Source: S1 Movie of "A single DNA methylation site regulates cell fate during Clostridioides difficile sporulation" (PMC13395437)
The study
The authors examine how DNA methylation by the enzyme CamA affects sporulation in this anaerobic gut bacterium, and how activation of the early sporulation sigma factor σF relates to the fate of individual cells. Sporulation begins with an asymmetric division that makes a small forespore and a larger mother cell.

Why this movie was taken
Wild-type cells (630Δerm background) were grown under sporulation-inducing conditions, then moved to a nutrient-rich agarose pad in a sealed anaerobic chamber and filmed at 37 °C. Companion movies show sigF and sigE mutants. Left panel: FM 4-64, a membrane dye, in gray. Right panel: the same field, phase contrast merged with FM 4-64 in cyan. The paper uses membrane staining to judge whether a cell has divided asymmetrically. There is no σF reporter colour in this movie. The methods give one frame every 2.5 min; no clock or scale bar is visible in the frames supplied.

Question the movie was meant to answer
What happens over time to individual cells in a sporulating wild-type culture after nutrients are restored, and does it differ with their state at the start?

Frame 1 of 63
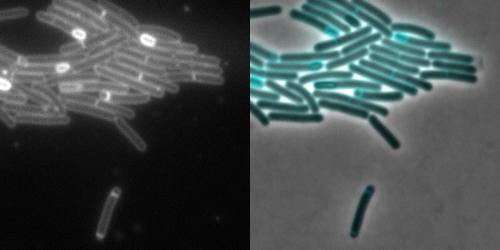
Sporulating *C. difficile* splits itself into two unequal cells with different fates. A septum near one pole makes a small forespore and a large mother cell. From other work, σF becomes active in the forespore and σE in the mother cell, which then engulfs the forespore, helps build its protective layers and finally lyses to release the spore. Returning these cells to rich medium asks which of them can still go back to growth and which are committed to finishing the spore. σF activity is not reported here, so stage has to be read from membrane shape.

At the start the culture is unsynchronised. Most rods have only an even membrane outline and no polar septum, so they are undivided, though some may already have begun the sporulation programme. A few carry straight cross-walls away from the poles, which fits ordinary division. The isolated cell below the cluster has a membrane band close to one pole, probably an asymmetric septum. One cell in the cluster has a strongly stained, curved septum, as expected when the mother cell membrane starts to wrap the forespore. Several others hold intensely stained ovals, probably forespores at or beyond engulfment, where two membranes lie together. None is clearly phase-bright, so mature spores are not evident yet.

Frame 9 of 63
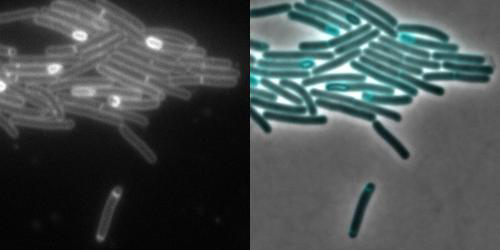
The culture is already splitting into two behaviours. Undivided rods have resumed growth: over about 20 min the rod projecting from the cluster's lower edge lengthens by roughly a fifth, and its neighbours push the cluster outward as they elongate. Restored nutrients have probably lowered the starvation signals that sustain Spo0A activity, while wall synthesis along the cell body resumes.

Cells past asymmetric division do not share this response. The isolated rod keeps its polar septum and barely lengthens, so it has not visibly reverted to vegetative growth. In the cell with the curved septum, the strongly stained mother cell membrane extends further around the forespore, turning an open cup into a more nearly closed one. Engulfment is therefore continuing in rich medium, which suggests that this cell is committed to sporulation. The intensely stained oval forespores persist at similar size, with none clearly phase-bright. Whether the isolated cell is committed or merely delayed remains open.

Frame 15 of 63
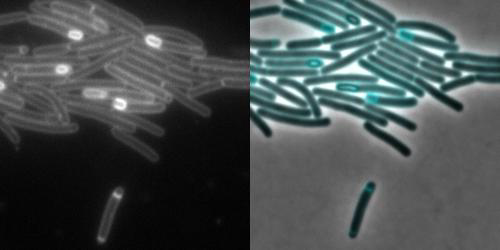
The two fates are diverging further over these 15 min. In the engulfing cell, the mother cell membrane has advanced around the forespore: the open cup now looks like a closed ring. Engulfment is therefore at or near completion, although membrane staining at this resolution cannot show whether the final fission that frees the forespore inside the mother cell has happened. That mother cell has scarcely lengthened, and other forespore-bearing cells are similarly static. Two of their oval forespores now show a slightly lighter centre inside a dark rim, possibly the start of core dehydration, but none is clearly phase-bright.

Undivided rods keep elongating, the rod below the cluster by about 16%, and push the stack at the cluster's right edge out of view. Some are also completing ordinary division: daughters at that edge now bend apart at their shared cross-wall, probably as hydrolases split the septal peptidoglycan and growth pressure levers them.

The isolated rod lengthens by only about 3%, but its polar septum now stains as a stronger, sharper band. Septal membrane has probably accumulated or matured, though a slight focus change could contribute. No clear curvature is evident, so engulfment has not visibly begun.

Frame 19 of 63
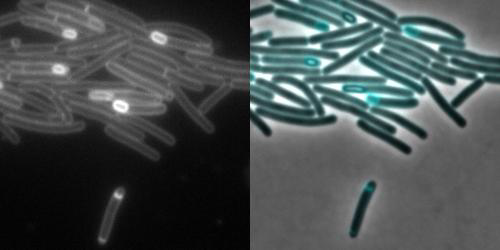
The contrast between growing and committed cells holds over these 10 min. Undivided rods at the cluster's lower edge each lengthen by roughly a tenth, at least as fast as earlier, implying a doubling time of a little over an hour if sustained. Another rod, whose inner pole stays beside the stack, pivots progressively away from it and opens a gap. It may be hinging on a newly divided sister as septal wall is cut, but pushing by growing neighbours could contribute.

In the cell with the recently closed engulfment ring, the forespore itself now enlarges: its membrane ring lengthens along the cell axis by about a quarter with little change in width, while the mother cell gains only about 2%. The engulfed forespore is probably still growing or being reshaped once it is enclosed. The neighbouring cell with a long oval forespore moves sideways with little change in length, so growing neighbours are probably pushing it. Several forespores have lighter centres within dark rims, but none is yet fully phase-bright, which suggests that core dehydration and cortex formation are at most beginning.

The isolated cell neither grows measurably nor shows convincing septal curvature; its fate remains open.

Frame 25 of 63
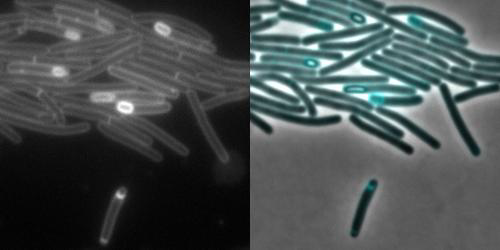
Forespores enclosed before filming are now maturing while the growing population elongates faster. Over these 15 min the centres of two oval forespores, one within the inner cluster and one near its upper edge, brighten strongly inside dark rims, and the elongated forespore's centre brightens more modestly. In other work on this species, phase brightness accompanies cortex synthesis and heat resistance (PMC3789829), so their cores are probably dehydrating. The most intensely stained forespore stays dark inside, as expected for one enclosed only recently.

The rod pivoting from the lower right edge of the stack lengthens by roughly a quarter, equivalent to a doubling time near 45 min, shorter than in the previous interval. It keeps swinging about its inner pole, which travels with the stack. The neighbouring rod, also elongating, presses its tip against that rod's flank, so pushing probably adds to any hinging at the division site. Higher in the stack, a gap briefly opens between cells and then closes as their poles meet, showing how growth reshuffles the packing.

Forespore-bearing mother cells lengthen by only about 2%, and the one with the most intensely stained forespore is carried sideways by about a tenth of its length. The isolated cell also gains only about 2%. Its septum now bows slightly toward the mother cell, which could be early engulfment, though the bow is close to the resolution limit.

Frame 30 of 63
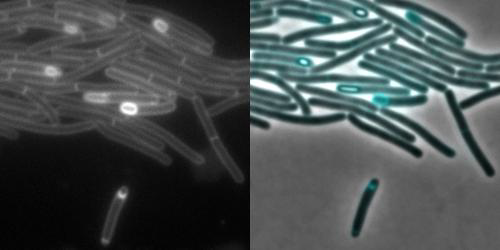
Resumed growth has now led to ordinary division. The rod splaying from the stack's lower right edge lengthens by about another fifth over 12.5 min, holding its doubling time near 45 min. Late in the interval it gains a membrane band almost exactly at midcell, visible before any constriction in phase contrast. FtsZ probably assembled there rather than near a pole, so this cell has returned to the vegetative cycle. Similar cross-walls appear in several rods within the cluster.

Forespore-bearing cells neither elongate measurably nor gain such septa. The two adjacent ones slide in opposite directions, carried by growing neighbours.

Maturation continues in the older forespores: the two oval ones now have clearly phase-bright cores, and the elongated one's core brightens further within its dark rim, so core dehydration is probably well under way. The most strongly stained forespore lacks such an interior and is probably less mature, and another strongly stained one near the upper outer margin is also still dark.

The isolated cell changes little in length and keeps its outlined polar compartment and slightly bowed septum, with no clear engulfment progress.

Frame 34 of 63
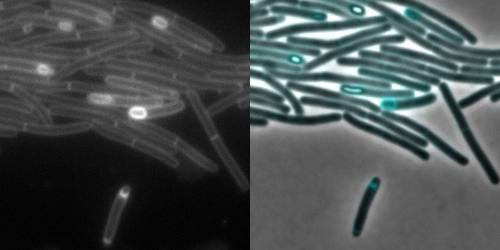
Cells that returned to the vegetative cycle are now dividing in several places, while committed cells stay at nearly constant length. The splayed rod lengthens by nearly another fifth in 10 min, so its doubling time is about 40 min. Its midcell membrane band persists without visible constriction or bending. Both halves therefore keep growing while their shared wall is still uncut, and daughter separation lags behind septation. Two neighbouring rods at the cluster's lower edge now also show membrane bands near midcell, consistent with FtsZ-directed ordinary division.

The mother cell with the most intensely stained forespore is pushed and tilted by its neighbours but does not elongate. Its forespore keeps a strong membrane ring around a phase-dark interior, so engulfment has not yet led to a visibly dehydrated core. The oval forespores brighten a little further, most clearly the one near the upper edge, and the elongated one keeps its light interior.

The isolated cell gains about 2%, bringing its total to roughly 14% in over 80 min, while undivided rods double in less than that. Its outlined polar compartment is unchanged. This slow residual growth makes prompt vegetative reversion look less likely, but a stalled programme remains possible.

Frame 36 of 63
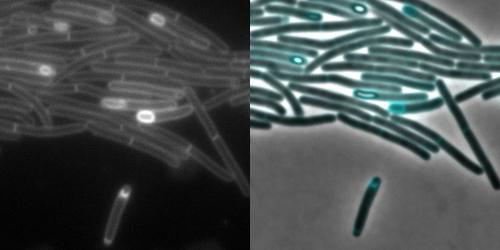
Growth in the dividing cells is now mechanically rearranging the committed ones. The two lower-edge rods with whole outlines lengthen by roughly 6–9% in 5 min, about the earlier pace, but not in step: one advances past its neighbour, so they slide along each other. The third rod is mostly shoved outward, probably by cells elongating behind it. Its midcell membrane band becomes stronger and sharper without visible constriction, suggesting that its division septum is maturing. The splayed rod's septum also remains unsplit, consistent with daughter separation lagging septation.

Both neighbouring forespore-bearing cells are now carried in the same direction at constant length, unlike their earlier opposite sliding. The one with the most intensely stained forespore ends with its mother cell pole against the splayed rod's flank. Its forespore stays phase-dark, while the elongated forespore keeps its light core inside a dark rim.

The isolated cell does not visibly change, so its polar compartment has neither led to clear engulfment nor been reversed.

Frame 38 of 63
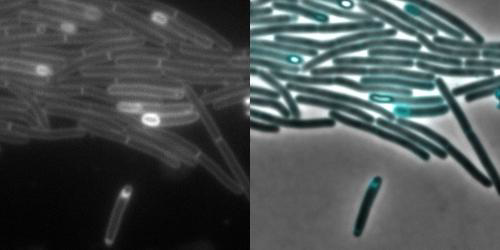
Daughter separation is now catching up with septation in parts of the cluster. Within the stack, a narrow pale seam between end-to-end rods opens over 5 min into a clear gap between rounded poles, and a similar junction near the lower edge widens. Hydrolases have probably split the septal wall there while elongation pushes the daughters apart. The splayed rod and its neighbour keep their midcell septa unsplit, so they are at an earlier point in the same cycle.

The mother cell with the elongated forespore is carried about a fifth of its length without growing. It slides past the cell with the most intensely stained forespore, whose far pole is levered flatter, and both now abut the splayed rod. The elongated forespore's light core and dark rim persist, so a passing focus shift is a less likely explanation. Progressive maturation would fit, whereas its neighbour's forespore remains phase-dark.

The isolated cell neither elongates nor visibly advances engulfment.

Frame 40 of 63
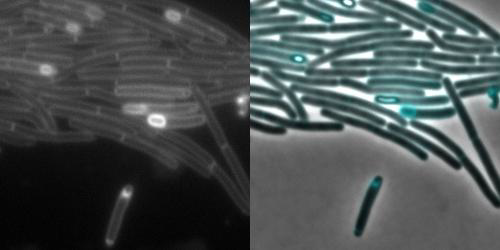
The returning vegetative cells keep elongating and separating, and their crowding now bends as well as moves them. Along the lower edge, the middle rod lengthens by about 8% in 5 min and slides outward past a neighbour whose tip barely advances. The rod above it, squeezed toward the splayed rod, curves more sharply while still growing. A pale seam behind this curved rod's inner pole widens, probably as septal wall is cut, although sliding poles could contribute. Its midcell septum and the splayed rod's remain unsplit, so daughters begin a new septation while older junctions are still parting.

Both neighbouring mother cells ride outward together by roughly a tenth of their length without growing. The elongated forespore stays light inside and the intensely stained one phase-dark, so the neighbours have not converged in maturity.

Strongly stained, irregular material moves further into view beside the rods across the gap. It lacks a surrounding mother cell and may be membrane from a lysed cell. The isolated cell is essentially unchanged.

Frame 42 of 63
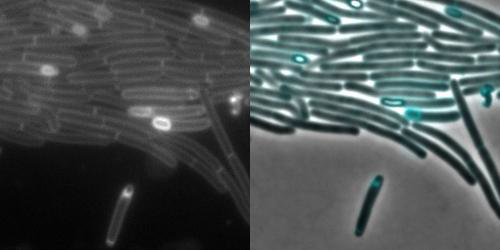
The colony's growth is now visibly cumulative, with forespores acting as passive markers of it. Over 5 min the round forespore deep on the inner side of the cluster barely shifts, while the one near the upper outer margin is carried by about half the isolated cell's length. Elongation probably adds up along the aligned rods, so cells at the margin move farthest.

The middle lower-edge rod lengthens by roughly 8%, close to the earlier pace. The splayed rod's midcell septum has still not split. On the cluster's inner side, obliquely wedged rods become shorter and indistinct in the later part of the interval. Compression may be tilting them out of plane, although lysis of some cannot be excluded.

The two neighbouring mother cells are displaced without elongating, and the one with the intensely stained forespore straightens. Their forespores keep their different phase appearance. A strongly outlined rod beside them, which has no visible forespore, gains bright membrane spots on opposite flanks near one pole. This could be an attempted polar septum, though folded membrane would look similar. The isolated cell shows neither obvious growth nor clear engulfment.

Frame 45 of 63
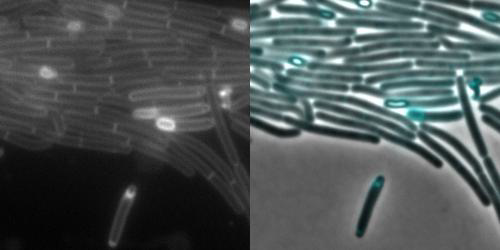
Daughter separation may now be starting in the splayed rod: the narrow pale notch at its midcell septum becomes clearer in phase contrast by the interval's end, although the halves stay aligned. Septal hydrolysis is probably under way but incomplete. The inner half lengthens by a little over a tenth in 7.5 min, again near a 45 min doubling time, and a wider gap opens beyond its inner pole. From the opposite side of the cluster's gap, other rods advance into view, and the strongly stained debris is carried toward the splayed rod.

Both neighbouring mother cells shift only slightly without growing, and their forespores keep their different phase appearances. The forespore near the upper outer margin, dark until recently, shows a faintly lighter centre, so it may be starting to mature. The strongly outlined rod is also displaced at constant length. Only one of its paired polar spots stays in place, so no polar septum has clearly formed. Lack of elongation may therefore not be confined to cells with a recognisable forespore. Non-growing cells here tend to keep stronger membrane staining, possibly because growth dilutes FM 4-64 elsewhere.

The isolated cell shows no obvious growth and no convincing engulfment progress.

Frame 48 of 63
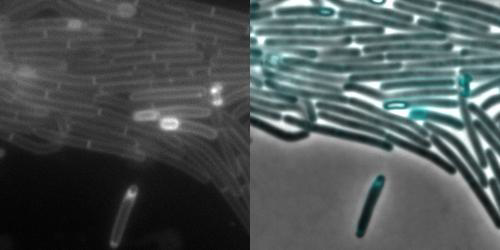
The growing colony is probably beginning to buckle out of its single layer. The round forespore deep on the inner side is carried further inward, and its sharp membrane ring blurs into a diffuse patch while nearby cells also lose definition. This favours my earlier explanation of crowding over lysis there, although lysis is not ruled out.

The splayed rod's inner half lengthens by about 6% in the first 5 min, close to its earlier pace. Rods from across the gap then crowd against it, and the membrane debris comes to overlap its inner pole. The rod looks paler there, probably from overlap or tilting rather than damage.

The mother cell with the intensely stained forespore is levered late in the interval: its far pole swings outward along the splayed rod while its length stays constant. Its forespore still lacks a light core. The elongated forespore's core looks brighter and its rim sharper, but its membrane also comes into better focus, so further maturation is uncertain. Elsewhere, a strongly stained forespore near the cluster's upper edge, long phase-dark, now has a clear light core inside a dark rim, so another engulfed forespore is probably maturing. The isolated cell is essentially unchanged.

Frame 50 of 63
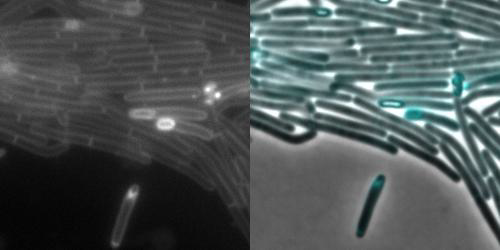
Growth is now shearing neighbouring parts of the colony in opposite directions. Over 5 min the lower-edge rods push further outward, while both adjacent mother cells reverse their earlier outward drift and slide inward together without lengthening. Rods crowding from across the gap probably push them back. The membrane debris moves with them and spreads into several pieces, as expected for remnants lacking an intact wall, although a small focus change helps resolve them.

An oblique rod wedged on the inner side shrinks to a short, dark profile, and the diffuse forespore patch is carried to the edge of view. Both fit compression tipping cells out of the layer; a nearby pale, featureless strip could be a tilted cell or a lysed one.

The elongated forespore keeps its bright core and sharp dark rim throughout, as expected for core dehydration with cortex assembly rather than a passing focus effect. The forespore near the cluster's upper edge keeps its newly light core as well. The elongated one's neighbour remains phase-dark despite the same surroundings. The isolated cell is essentially unchanged.

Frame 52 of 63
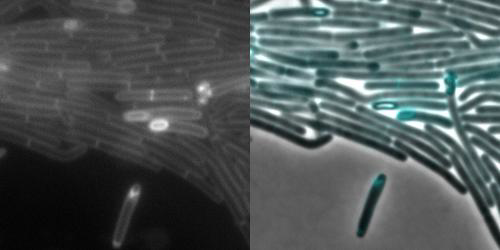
A rod that looked arrested is now starting a cross-wall, so lack of elongation has not excluded every non-growing cell from division. The strongly outlined rod beside the two mother cells has kept the same length all along and carries a persistent membrane spot near one pole, but no midcell septum at first. It then gains a bright membrane spot on one flank near midcell, joined by a second on the opposite flank within 5 min. This pattern fits an ingrowing septal ring. The site is close to the centre and the rod holds no forespore, which favours ordinary FtsZ-directed division over polar septation, although the polar spot leaves open an earlier attempt there. It still does not measurably elongate, so whether it is returning to growth or completing a delayed division remains open.

Both mother cells slide further inward at constant length while the lower-edge rods advance outward, so growth-driven shear continues. The elongated forespore keeps its bright core and dark rim; its neighbour's still shows no comparable core. The isolated cell's polar compartment is unchanged.

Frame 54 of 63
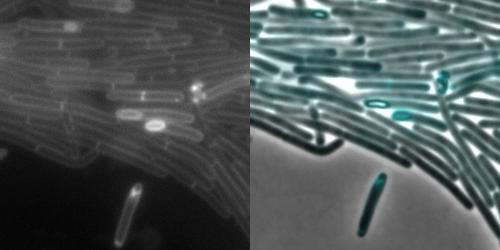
Cell separation and crowding now outpace what the single layer can hold. Among the lower-edge rods, a faint membrane cross-band becomes a pale notch and then a clear gap within 5 min, so splitting the septal wall can be quick once it starts. Higher in the cluster, a seam between end-to-end rods also opens.

At the margin, one rod pushes crosswise against an already bent edge rod and sharpens its bend into a kink. In the middle of the cluster, a rod's dark end zone lengthens step by step, probably as it rides over or under a neighbour. Both support buckling under growth pressure.

In the strongly outlined rod, the two flank marks become a brighter, more continuous band at constant length, so its septum is probably closing without resumed elongation.

The elongated-forespore mother cell slides inward faster than its neighbour. Neither lengthens, and only the elongated forespore has a bright core. The isolated cell is unchanged.

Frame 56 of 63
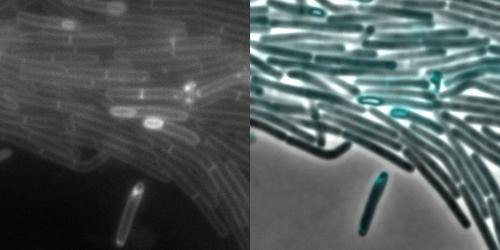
Crowding has just given way abruptly beside the mother cells. The slender oblique rod pressed across their far poles loses its visible inner stretch within 2.5 min, leaving only a faint trace. The freed rod ends promptly crowd together and form dark overlaps. Growth pressure has probably tipped or slipped that rod out of the layer; lysis could also remove its contrast, but no new bright membrane remnant is left behind.

Higher in the cluster, packed rods shift and darken together, and a faint cross-wall at one rod's midcell becomes distinct with a notch in phase contrast. Its septum may be maturing toward separation, but the rods also seem to change focus. The strongly outlined rod keeps its midcell band, now nearly continuous, without lengthening or separating. One half becomes paler, probably from tilting, since its length holds.

Both mother cells drift further inward at constant length, the elongated forespore's slightly faster. Its core stays bright, and by the end its neighbour's forespore shows the first faintly lighter centre inside a dark rim, perhaps the start of core dehydration. The isolated cell is essentially unchanged.

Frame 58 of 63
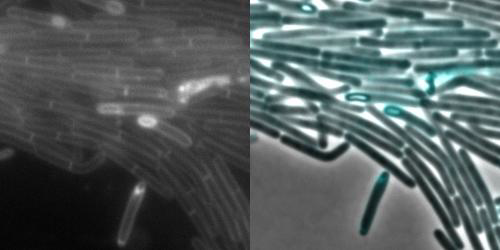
A rod bordering the membrane debris probably lyses here. Its envelope first stains more strongly along a still rod-shaped outline. Within the next 2.5 min it becomes a very bright, irregular mass, and dark cytoplasm is lost along much of its visible length. FM 4-64 probably reaches membrane it could not before, as the envelope fails and cytoplasm leaks out. Unlike the earlier disappearance of the oblique rod, this leaves bright remnants. Autolysis or crowding damage could be responsible. Programmed mother cell lysis is less supported, because no forespore is seen, although part of the cell lies out of view.

Lower-edge rods continue outward, and a second pale junction opens beside an existing one, consistent with continuing daughter separation.

Both mother cells drift further inward without lengthening. The intensely stained forespore's light centre becomes distinct inside a dark rim in phase contrast, so its core is probably beginning to dehydrate, about 105 min after its engulfment ring closed. The elongated forespore keeps its brighter core and dark rim. The isolated cell is essentially unchanged.

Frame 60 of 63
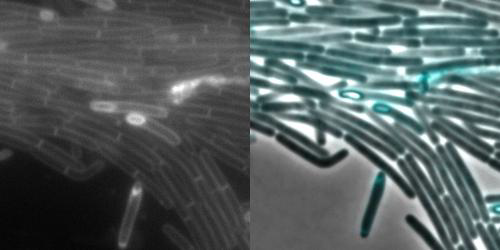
The less mature forespore now holds the change it has just made. In phase contrast its lighter core persists inside a darker rim, brightening little further, while its FM 4-64 signal shows a ring with some central stain. Persistence over 5 min favours real core dehydration over a passing focus change, although its core stays much dimmer than the elongated forespore's. Its mother cell is carried inward at constant length, this time faster than the one with the elongated forespore.

Vegetative cells keep separating and spreading. Below the mother cells, a pale gap opens at a previously continuous-looking junction within 2.5 min, consistent with rapid septal splitting. At the margin, one rod pole advances steadily by about half the isolated cell's length, probably pushed by growth behind it. Another forespore with a light core is carried into view.

The lysed rod's bright remnants drift without regaining a rod outline. The isolated cell tilts slightly, perhaps nudged by the approaching edge rod, but neither visibly grows nor clearly advances engulfment.

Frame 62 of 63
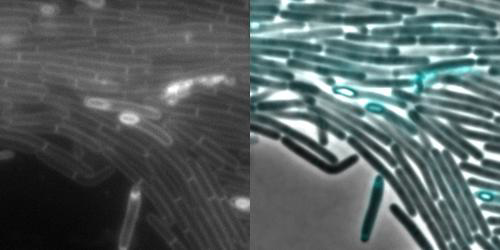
Growth pressure is now bending the outer files of vegetative rods as well as shearing them. Within the lower stack, a lens-shaped gap between two rods widens over 5 min as one bows into a sharper bend, and poles that sat side by side become staggered as neighbouring files slide. To the right of the mother cells, paired daughters part at a pale junction and swing out of line, as expected once the septal wall is cut.

The slender oblique rod beyond the phase-dark-rimmed, less mature forespore's mother cell loses most of its visible length within 2.5 min, while advancing rods close over its place. No bright remnants appear, so displacement out of the layer again seems likelier than lysis.

Both mother cells drift inward without lengthening. The less mature forespore keeps its lighter core, strengthening the case for maturation. The forespore that recently entered view has a bright core and dark rim, so it too is probably well advanced. The isolated cell, now touched by an edge rod, neither grows nor visibly advances engulfment.

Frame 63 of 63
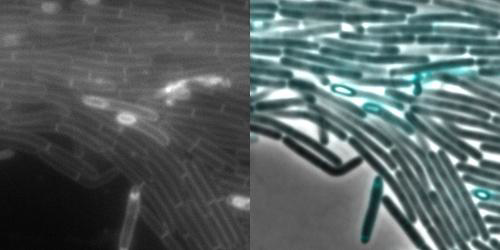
Growth pressure presses the bent lower files back together: the lens-shaped gap between two rods largely closes within 2.5 min, and a dark pole now overlaps the stack where they converge. Sliding relieved that bend, so it was a transient buckle. The lysed rod's remnants are pulled into separate pieces, as expected without an intact wall.

The less mature forespore keeps its light core and darker rim, again favouring core dehydration, though it remains dimmer than the elongated one. Neither mother cell has lengthened since the last frame or visibly lysed, so spore release has not been seen here.

Over about 155 min, undivided rods mostly returned to growth and division, while the tracked cells at or past engulfment stayed committed and matured their forespores. The isolated cell, with its asymmetric septum, did neither. It lengthened by only about a fifth in all, most of it in the first hour, and kept its septum without clear engulfment, which fits a stalled programme with slow residual growth. Without a σF reporter, the movie cannot show whether σF activation separates these fates.

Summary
Starved *C. difficile* cells either stay vegetative or divide near a pole into a forespore and a mother cell. Restored nutrients exposed how differently these states respond. Undivided rods were elongating by 20 min, some daughters were bending apart by 35 min, and a tracked rod placed a septum at midcell by 72.5 min. One lower-edge rod's doubling time shortened from about 85 min at first to about 50 min by 80 min, and the faster rods reached 40–45 min. Crowding then sheared, bent and probably buckled the layer, and one rod probably lysed near 142 min.

Cells with engulfing or engulfed forespores continued sporulation, each from its own starting point. Two oval forespores already enclosed at the start became phase-bright between about 35 and 80 min, and the elongated one gained a light core by about 60–70 min. Another, near the upper edge, followed at about 110–120 min. One curved septum became a closed ring by about 35 min. Its forespore then lengthened by about a quarter within 10 min, and a lighter core emerged at about 137–142 min, probably through core dehydration. No spore release was seen.

Growth was slow in these cells. The two tracked mother cells lengthened by roughly 10–20% overall. The isolated cell lengthened by about a fifth, mostly in the first hour, with its septum retained, slightly bowed for part of the movie, and no clear engulfment.

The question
Partly. Fate did follow starting state in the cells I could track: rods without a polar septum mostly grew and divided (frames 9, 30, 54), while cells at or past engulfment did not return to division and continued maturing (curved septum, frames 1–15; phase-bright ovals, frames 15–34; light core in the last-enclosed forespore, frames 56–63). The isolated cell, with a polar septum but no clear engulfment, lengthened slowly and did not divide (frames 1, 30, 63). Asymmetric division alone therefore did not ensure timely completion. Here that intermediate class rests on one cell, although replicate 2 also contains a cell whose polar septum persists without engulfment. Companion sigE-mutant cells likewise keep unengulfed polar septa, as expected from the block at asymmetric division reported for sigF and sigE mutants (PMC3789829). Many cells left view, and spore release was not reached. Without a σF reporter, this movie cannot link fate to σF activation. In a companion movie of wild-type cells described as having activated σF (S7), rods fluorescent along their whole length still elongated and divided, while one other cell matured a forespore, so σF activity may not by itself commit a cell.

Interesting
1. The isolated cell grew slowly behind a persistent polar septum, with a bright membrane spot at its opposite pole. It could be stalled between programmes, perhaps attempting a second polar septum, as in the disporic forms of sigF and sigE mutants (PMC3789829). The slow growth is fairly certain, the explanation is not. Test with σF and σE reporters, DNA staining and longer filming.

2. One strongly outlined rod kept a constant length from the start, gained a membrane spot near one pole at about 100 min, then made a near-midcell septum at about 125–137 min. Septation may be uncoupled from growth during recovery, or a polar attempt may have been abandoned for a delayed midcell division. I am confident of the midcell septum, much less of the polar attempt. Test by following FtsZ, σF and a label for new peptidoglycan in many such cells.

3. Forespores matured one after another, and late maturation was slow: about 100 min from ring closure to a visible light core in one cell, despite rich medium. The elongated forespore gained its light core long before its neighbour. Timing and size may reflect stage at transfer, septum position or nutrient supply. The differences are clear, their cause unknown. Test with σG and σK reporters, relating septum position to forespore size and phase brightness.

